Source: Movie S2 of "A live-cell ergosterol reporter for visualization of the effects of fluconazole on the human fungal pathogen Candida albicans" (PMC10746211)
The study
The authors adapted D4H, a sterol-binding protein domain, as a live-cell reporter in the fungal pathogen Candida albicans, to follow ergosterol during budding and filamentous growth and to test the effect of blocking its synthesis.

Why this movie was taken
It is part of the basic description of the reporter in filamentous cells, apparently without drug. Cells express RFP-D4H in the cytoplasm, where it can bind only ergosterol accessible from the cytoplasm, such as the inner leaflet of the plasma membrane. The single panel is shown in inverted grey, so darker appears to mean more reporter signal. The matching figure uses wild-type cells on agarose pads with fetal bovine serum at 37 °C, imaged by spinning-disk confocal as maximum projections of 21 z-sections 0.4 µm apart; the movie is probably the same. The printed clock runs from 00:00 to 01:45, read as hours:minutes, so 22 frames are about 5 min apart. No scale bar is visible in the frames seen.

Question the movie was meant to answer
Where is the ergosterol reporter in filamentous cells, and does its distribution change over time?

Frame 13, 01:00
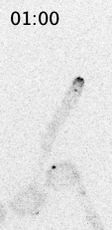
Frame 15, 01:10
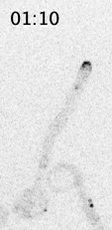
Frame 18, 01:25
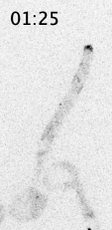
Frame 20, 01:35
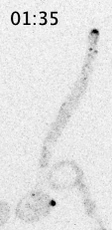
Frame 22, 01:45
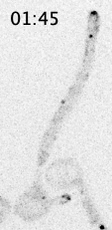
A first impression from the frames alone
An intense ergosterol store appears at the edge before the second outgrowth and is dispersed as the filament emerges. Seen: at 01:30 the mother has two small spots. At 01:35 one very intense spot, far brighter than the weak edge spot of earlier frames and similar to the large patches of the older cell, sits at the edge with no clear filament. By 01:40 a short projection has formed there with much weaker, patchy signal, and by 01:45 its end carries a few foci around a rounded tip. A smaller spot also preceded the first germ tube of this cell at 00:10. Inference: a sterol-rich compartment may dock and be used as membrane for the initial bulge, or vesicles may pile up until the wall yields and then fuse in a burst. Both differ from simple steady delivery of sterol by a growing tip, because reporter peaks before growth and falls during it.

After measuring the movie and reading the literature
Ergosterol spot marks where a second filament emerges
In one Candida cell a bright patch of ergosterol reporter appears on the edge where a second filament is found five minutes later, as the authors already describe for growth sites in general; its dimming afterwards is seen, but strong dimming in the next frame occurred in only 3 of 10 outgrowths and its cause is untested.

Two limits first. The mechanism proposed by the first reader, a docked sterol store or a vesicle burst, cannot be tested here: there is one reporter, five-minute frames and a maximum projection. And whether the cell edge was still flat at 01:35 is unsettled; with the spot masked, the fitted outline runs through its centre.

What is seen is a real spot. At 01:35 the younger mother carries the strongest compact reporter signal measured in the movie (5116, saturated) on a stable background, and a filament occupies that place five minutes later. The bright centroid moves outward about 7 pixels per frame and leaves no bright residue at the neck.

The fall is also seen, in this one outgrowth: 5879, then 2332, then 4150. It survives nine measurement settings. But it is a dip with a rebound to about 71%, and the established first tip shows a comparable dip, 7276 to 3361, with no emergence involved. The first tube of the same cell also began as a spot and then rose, from 2328 to above 9000.

Across ten outgrowths in S1, S2 and the S3 control, signal fell by more than 40% in the next frame in 3 of 10, and by any amount in 6 of 10. Two frames on, it was below its starting value in 6 of 9, including all five S3 buds followed that far, one only marginally. That part favours the reader: falls after emergence are not rare in S3, though there two frames mean thirty minutes of bud growth. So a peak followed by a fall is neither a rule nor an isolated oddity. In S3's fluconazole panel, one bud emerged from only a faint patch (by eye), so a strong spot is not required.

My preferred account, about 75%, is inference: sterol-rich membrane gathers at the new polarity site just before or as the cell bulges, then rides forward as the apical cap and spreads. A store or a burst remains possible for this event.

The paper already states that ergosterol accumulates at nascent sites before a visible protrusion, and Figure 1B shows this cell's first tube. It does not mention the second tube or plot signal through emergence; supplementary figures S1-S4 could be read only by legend. A weak rim spot may have shifted toward the site beforehand, in one cell with a broken track, so it is only a lead. The finding is a further example of reported behaviour.

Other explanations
1. A sterol-rich compartment docks and is used as membrane: about 10%. For: sudden, compact, deep fall, and later falls in S3. Against: 7 of 10 outgrowths do not lose more than 40% in the next frame; the first tube of the same cell rises; paper's punctae do not overlap Snf7 or BODIPY, although this spot was not tested. In S3's fluconazole panel an upper-left bud emerges at 03:00-03:15 from only a faint broad patch, with no compact spot (by eye), so a strong spot is not required, in line with the paper's own conclusion.
2. Vesicles pile up and fuse in a burst: about 10%. Not separable here from the lead; needs a vesicle marker and 10-30 s frames. Same counts apply.
3. Bystander mobile puncta: about 3%. Mobile puncta exist, but this is larger and the tube starts there.
4. Noise, bleaching, display scaling, debris: about 2% (stable background).
Add-on, compatible with any of these: a bump or axial tube already present at 01:35, about 25%; masked fits place the spot on the rim.

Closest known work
Nearest: PMC10746211 (source, opened): same reporter and movie, states accumulation before visible protrusion. Left as new: only the second tube's numbers (one event) and the ten-outgrowth count.
PMC9797089 (opened at passages): D4H and filipin concentrated at the C. albicans hyphal apex; tip enrichment reduced in osh4 with normal hyphal growth. Differs: no emergence time course in the passages read.
PMC7265315 (opened at passages): fission yeast D4H; reversible sterol flow between plasma membrane and internal compartments on Arp2/3 inhibition; D4H even depleted at growth sites. Makes a store conceivable, in another species under drug.
PMC8546852 (opened at passages): C. albicans Spitzenkoerper is mainly secretory vesicles; no sterol, no emergence burst in passages read.
PMC4728132 (opened at passages): budding yeast polarity clusters compete, sometimes relocate, and Sec4 vesicles arrive within about 1 min; no sterol.

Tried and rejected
Threshold segmentation of the mother failed by merging with its tube; ellipse fits used instead. High-gain view was blank and unused. 'Discharge after a peak' as a general rule: tested on ten outgrowths and nine settings, not upheld for the next frame, but signal two frames on is lower in 6 of 9, so not cleanly refuted for slow-sampled S3 buds. Rolling test by tracking the tube base was inconclusive because that signal is weak in most frames. Fluconazole panel was inspected by eye only. Nine literature searches (32-33 and none since) gave nothing closer than the source; a check returned unrelated papers; that count is of eight distinct searches, and absence from them is weak evidence.

